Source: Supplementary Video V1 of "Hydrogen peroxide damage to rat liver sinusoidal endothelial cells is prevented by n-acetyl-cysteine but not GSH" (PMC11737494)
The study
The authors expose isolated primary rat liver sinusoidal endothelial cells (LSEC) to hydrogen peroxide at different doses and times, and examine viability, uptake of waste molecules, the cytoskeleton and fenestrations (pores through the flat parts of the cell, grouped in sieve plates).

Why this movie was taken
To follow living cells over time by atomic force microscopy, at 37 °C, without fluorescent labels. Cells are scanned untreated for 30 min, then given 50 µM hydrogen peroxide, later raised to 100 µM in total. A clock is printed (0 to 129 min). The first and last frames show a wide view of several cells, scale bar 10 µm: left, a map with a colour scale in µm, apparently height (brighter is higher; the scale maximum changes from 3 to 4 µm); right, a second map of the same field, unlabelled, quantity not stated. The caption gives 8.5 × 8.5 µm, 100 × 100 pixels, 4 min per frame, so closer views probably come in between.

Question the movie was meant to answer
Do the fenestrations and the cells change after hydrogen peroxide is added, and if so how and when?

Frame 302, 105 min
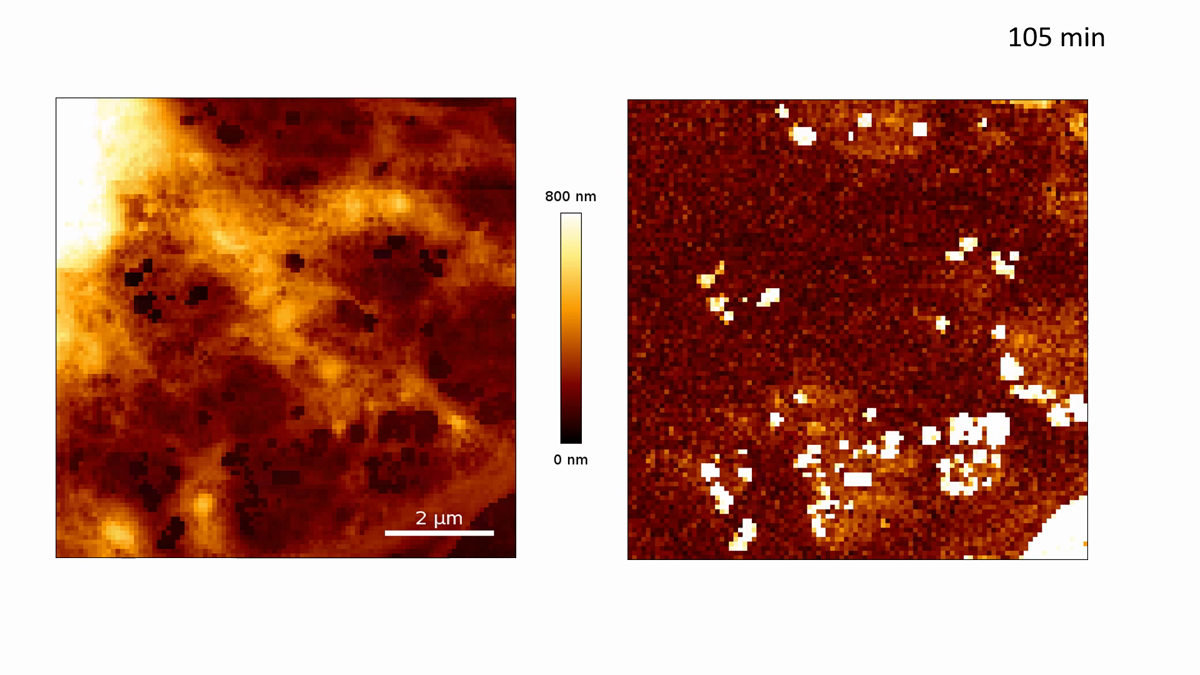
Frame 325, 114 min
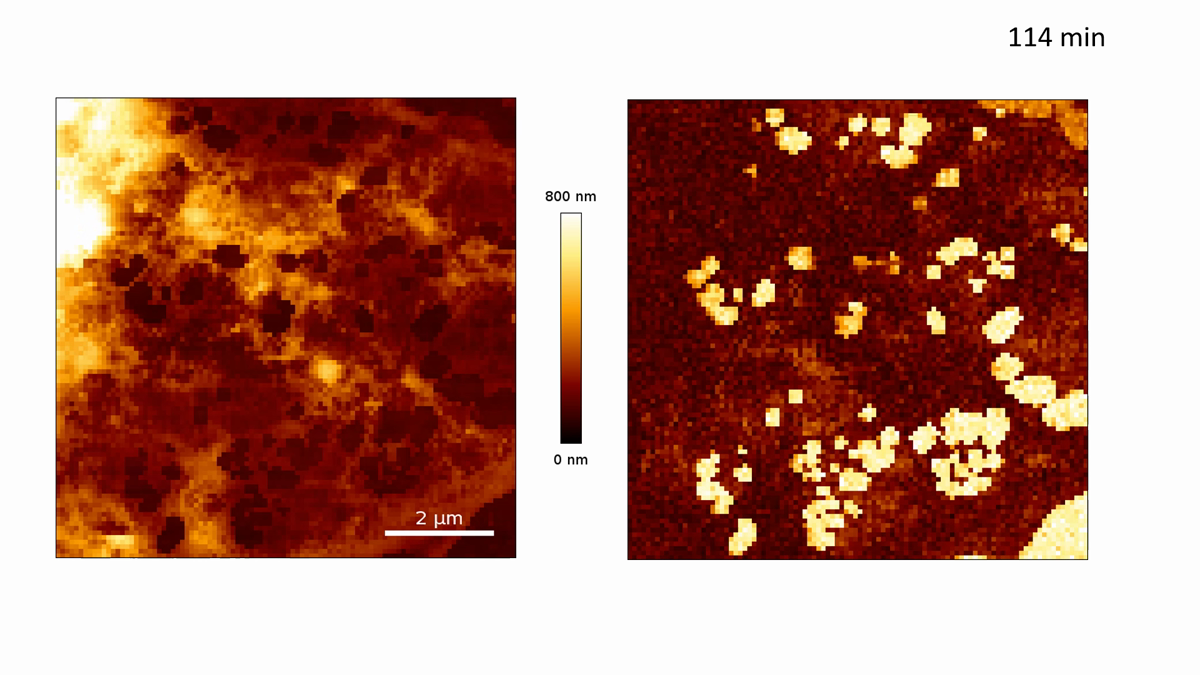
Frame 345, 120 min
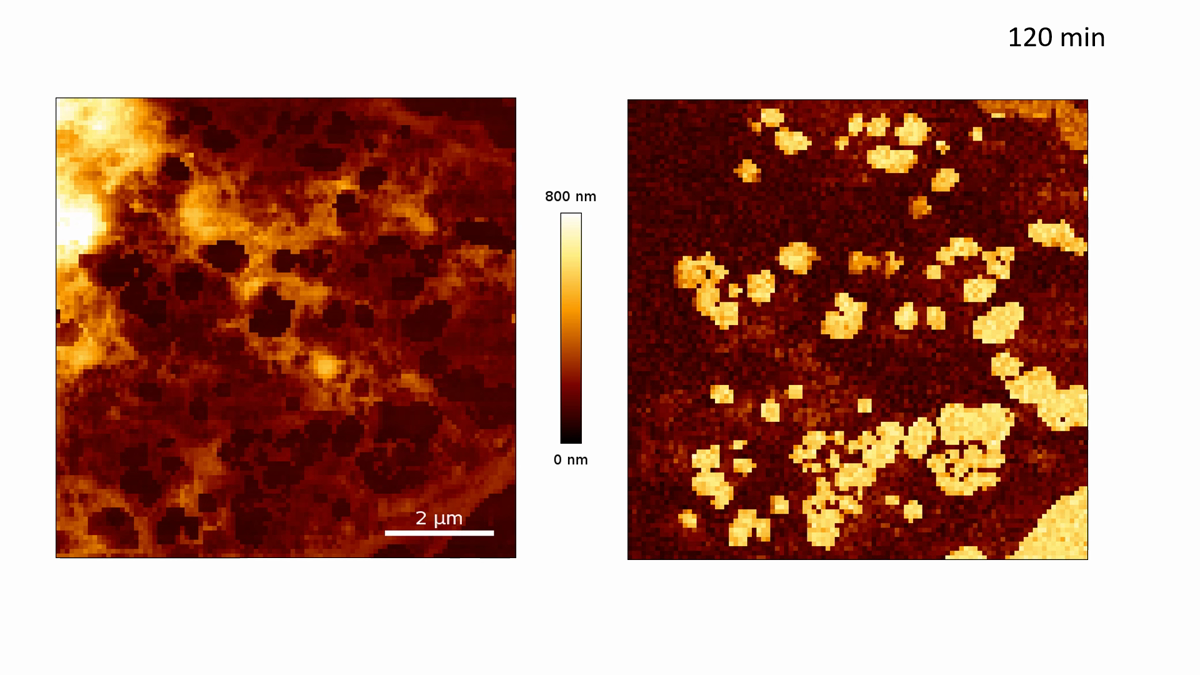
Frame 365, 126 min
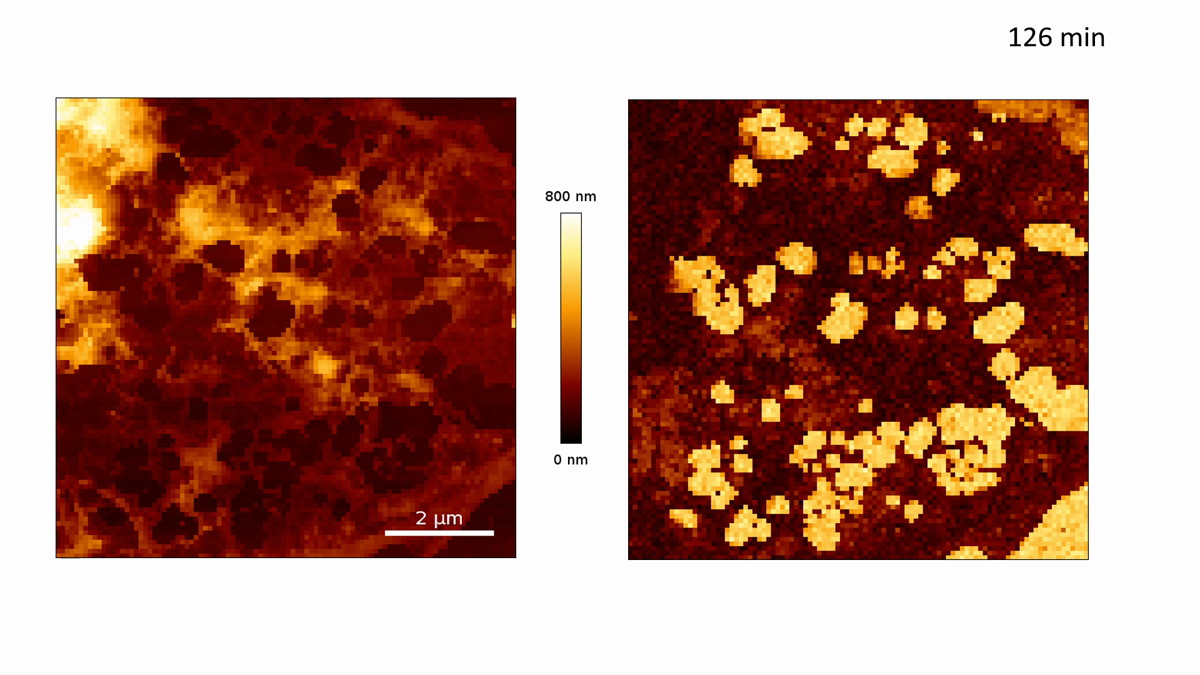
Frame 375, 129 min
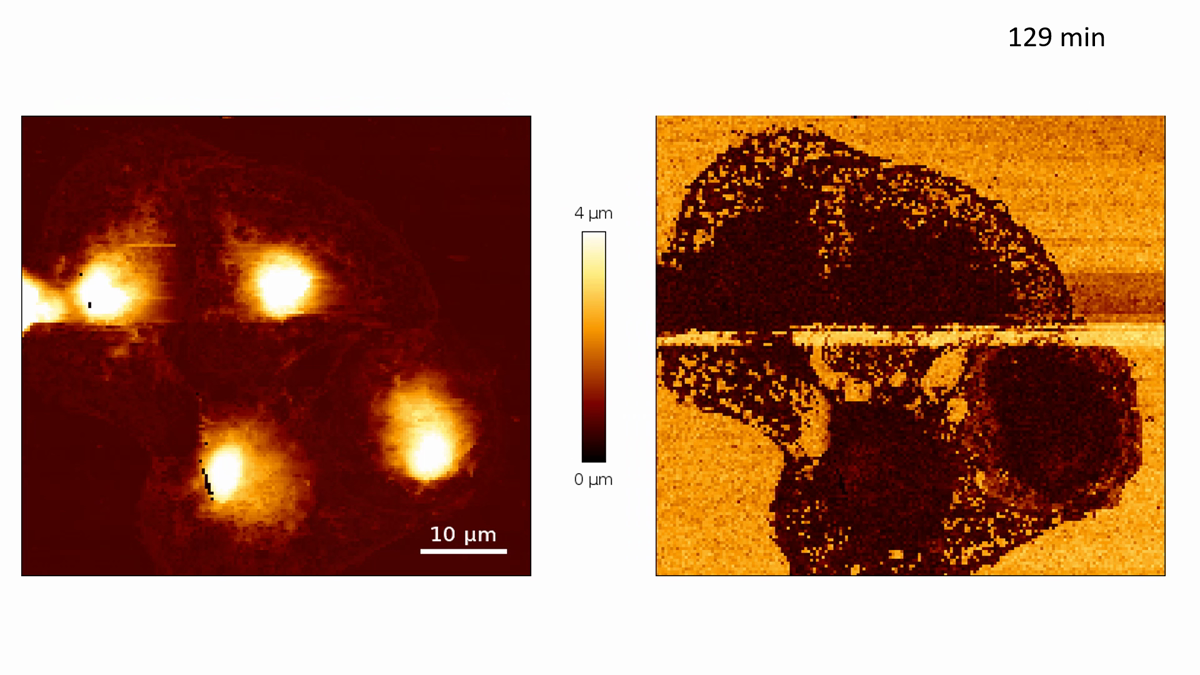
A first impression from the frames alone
The thick cytoplasm deflates within one scan interval, leaving at least one solid lump, and the event may be recorded inside a scan. Seen: holes widen slowly through 111 min with ridges almost unchanged; at 114 min ridges have sunk and broken up, while one compact lump between the plates stays in place and stands out more sharply. In the 114 min scan the isolated lower lump appears as a cut-off horizontal streak, as if its height changed during those lines. Inference: abrupt leakage of soluble contents or collapse of the cortex would lower fluid cytoplasm but leave a solid organelle. If the slow scan began at that side, the event may be dated to a few scan lines. The bare substrate also changes in the second map at this time, so a tip or force change, or the probe dislodging the lump, is a real rival.

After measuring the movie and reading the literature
Poisoned liver cell edge drops between two scans
In one recording of a liver vessel cell in hydrogen peroxide, the thick parts of the cell edge dropped within one to two scans of about three minutes, 7 of 18 bumps lost more than half their height, and one bump was caught partway through its own disappearance.

No leak dye, force log, raw line data or second cell is available, so the cause is untested and everything below is one event in one field.

The observation is partly confirmed. After a quiet period the thick cytoplasm at this cell's edge fell fast. Pixels dropping over 150 nm numbered 0-10 per interval from 69 to 111 min, then 358 and 142, then almost none. No tracked lump was lost in 15 intervals from 60 to 111 min. By 117 min, 7 of 18 lumps had lost more than half of their height; 11 of 18 had not. So the reader's compact lump is real, and it stood taller, but it is one of several keepers, and its solidity is not shown.

The cut-off streak is a lump seen partway. At 114 min it is full height at line 95 and missing at line 94; by 117 min it is gone. The bottom lines as a whole also keep their height until the next scan. This places the event within that scan if scanning ran upward, an inference. It does not time the whole field: 1 of 6 column blocks steps at line 94, another lump site changes nearer line 89-91, and lines 90-94 show only a third to a half of their eventual loss. The drop was spread over at least several lines, and elsewhere it is dated only to one or two scans.

Openings followed at some sites. One lost lump became mostly substrate-like at once, one later, three partly, two essentially not; a neighbouring ridge opened too. Lost lumps tended to rise before the event, without significance (p = 0.085).

Measurements against: lumps also left their spots at 31-40 min, when the cell was mobile, and at 55-60 min, when the field shifted by 4.4 pixels; relocation at 111-117 min is not excluded by my test. The substrate signal in the second map falls during the event. It falls in lines that still had full height, which argues against a probe change as sole cause, without removing it. The probe may have burst the lower lump.

Dying-cell lysis is the leading cause at even odds: LDH release in the paper's Figure 2 becomes significant between one and two hours. Cortical failure without leakage remains open.

The paper already states flattening and gaps for this video, and Figure 4 stops at 111 min. Flattening on lysis is known for other cells (PMC5752838), rupture in live LSEC from PMC12781066. What remains new is timing and lump-by-lump fate, in one cell margin.

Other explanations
1. Cortical or cytoskeletal failure without leakage, 0.3. For: tall material keeps partial height and 11 of 18 lumps stay; holes widen. Against: none decisive. Figure 5 text reports no change of actin but fewer microtubules.
2. Force, tip or display change as the whole explanation, 0.12. For: substrate signal in the second map falls 217, 198, 183 over the three scans, coinciding with the event; force was adjusted to scanning conditions for each cantilever. Against: in the 114 min scan it is already low in lines 95-99 that kept their height (198, versus 201 in lines 85-94), substrate height is stable (106, 97, 97 nm), and neighbouring lumps go opposite ways. The force log is absent, so it is not eliminated.
3. Probe burst or displaced the lower lump, 0.35 for that lump; less as cause of all losses. For: the cut lies exactly where the probe was; other columns do not step there. Against: no lump lost in 15 preceding intervals under repeated contact.
4. Several lumps bursting separately, within minutes, 0.35 (overlaps with the main account). For: staggered lines and different fates. Against: 7 losses within two scans after 15 quiet ones suggests a shared cause.
5. Lumps moved instead of collapsing, 0.1. For: lumps moved at 31-40 min; the displacement test does not exclude it. Against: mean height fell as well and one site opened to substrate at once.
6. Splice or drift: not supported (0.2 pixel).
Probabilities overlap and do not sum to one.

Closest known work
PMC11737494 (opened): nearest; same video, flattening and gaps already stated. New here: the timing, lump-by-lump fates and one lump caught mid-scan.
PMC12781066 (opened, passages): live LSEC under phototoxic ROS; arrest, fenestration closure and membrane rupture in some cells; gaps above 350 nm in AFM with Oxyrase. Same: ROS, rupture, gaps. Differs: no timed height drop in passages read.
PMC5752838 (opened, passages): review; in pyroptosis cells stay attached with flattened cytoplasm, little swelling; necroptosis shows swelling and rupture. Same: flattening on lysis. Differs: not LSEC, not height over time. It makes flattening on lysis known in general.
PMC7311612 (opened, passages): gaps in one of two live LSEC over 80 min of AFM; tip-driven remodelling not excluded.
PMC5554186 (opened, passages): QI imaging and slope maps in live LSEC; no collapse in passages read.
PMC5490010, PMC10959525 (not opened, search abstract only): toxin-triggered transcellular tunnels; a lead only.

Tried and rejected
Withdrawn from my first version: (a) collapse of the whole field within one or two scan lines: only 1 of 6 column blocks steps at line 94; (b) most lumps do not survive: 11 of 18 keep half or more of their height; (c) the compact lump as the single survivor; (d) general swelling beforehand: p = 0.085, 2 of 7 lost lumps fell; (e) two separate losses as proof of one time boundary; (f) the first version's statement of 60-170 nm rise, which the lump table does not support.
Not used: row trend of substrate signal for scan direction (rank correlation 0.15). Not informative: search for displaced lumps within 12 pixels. Height-scale change and splice not supported.

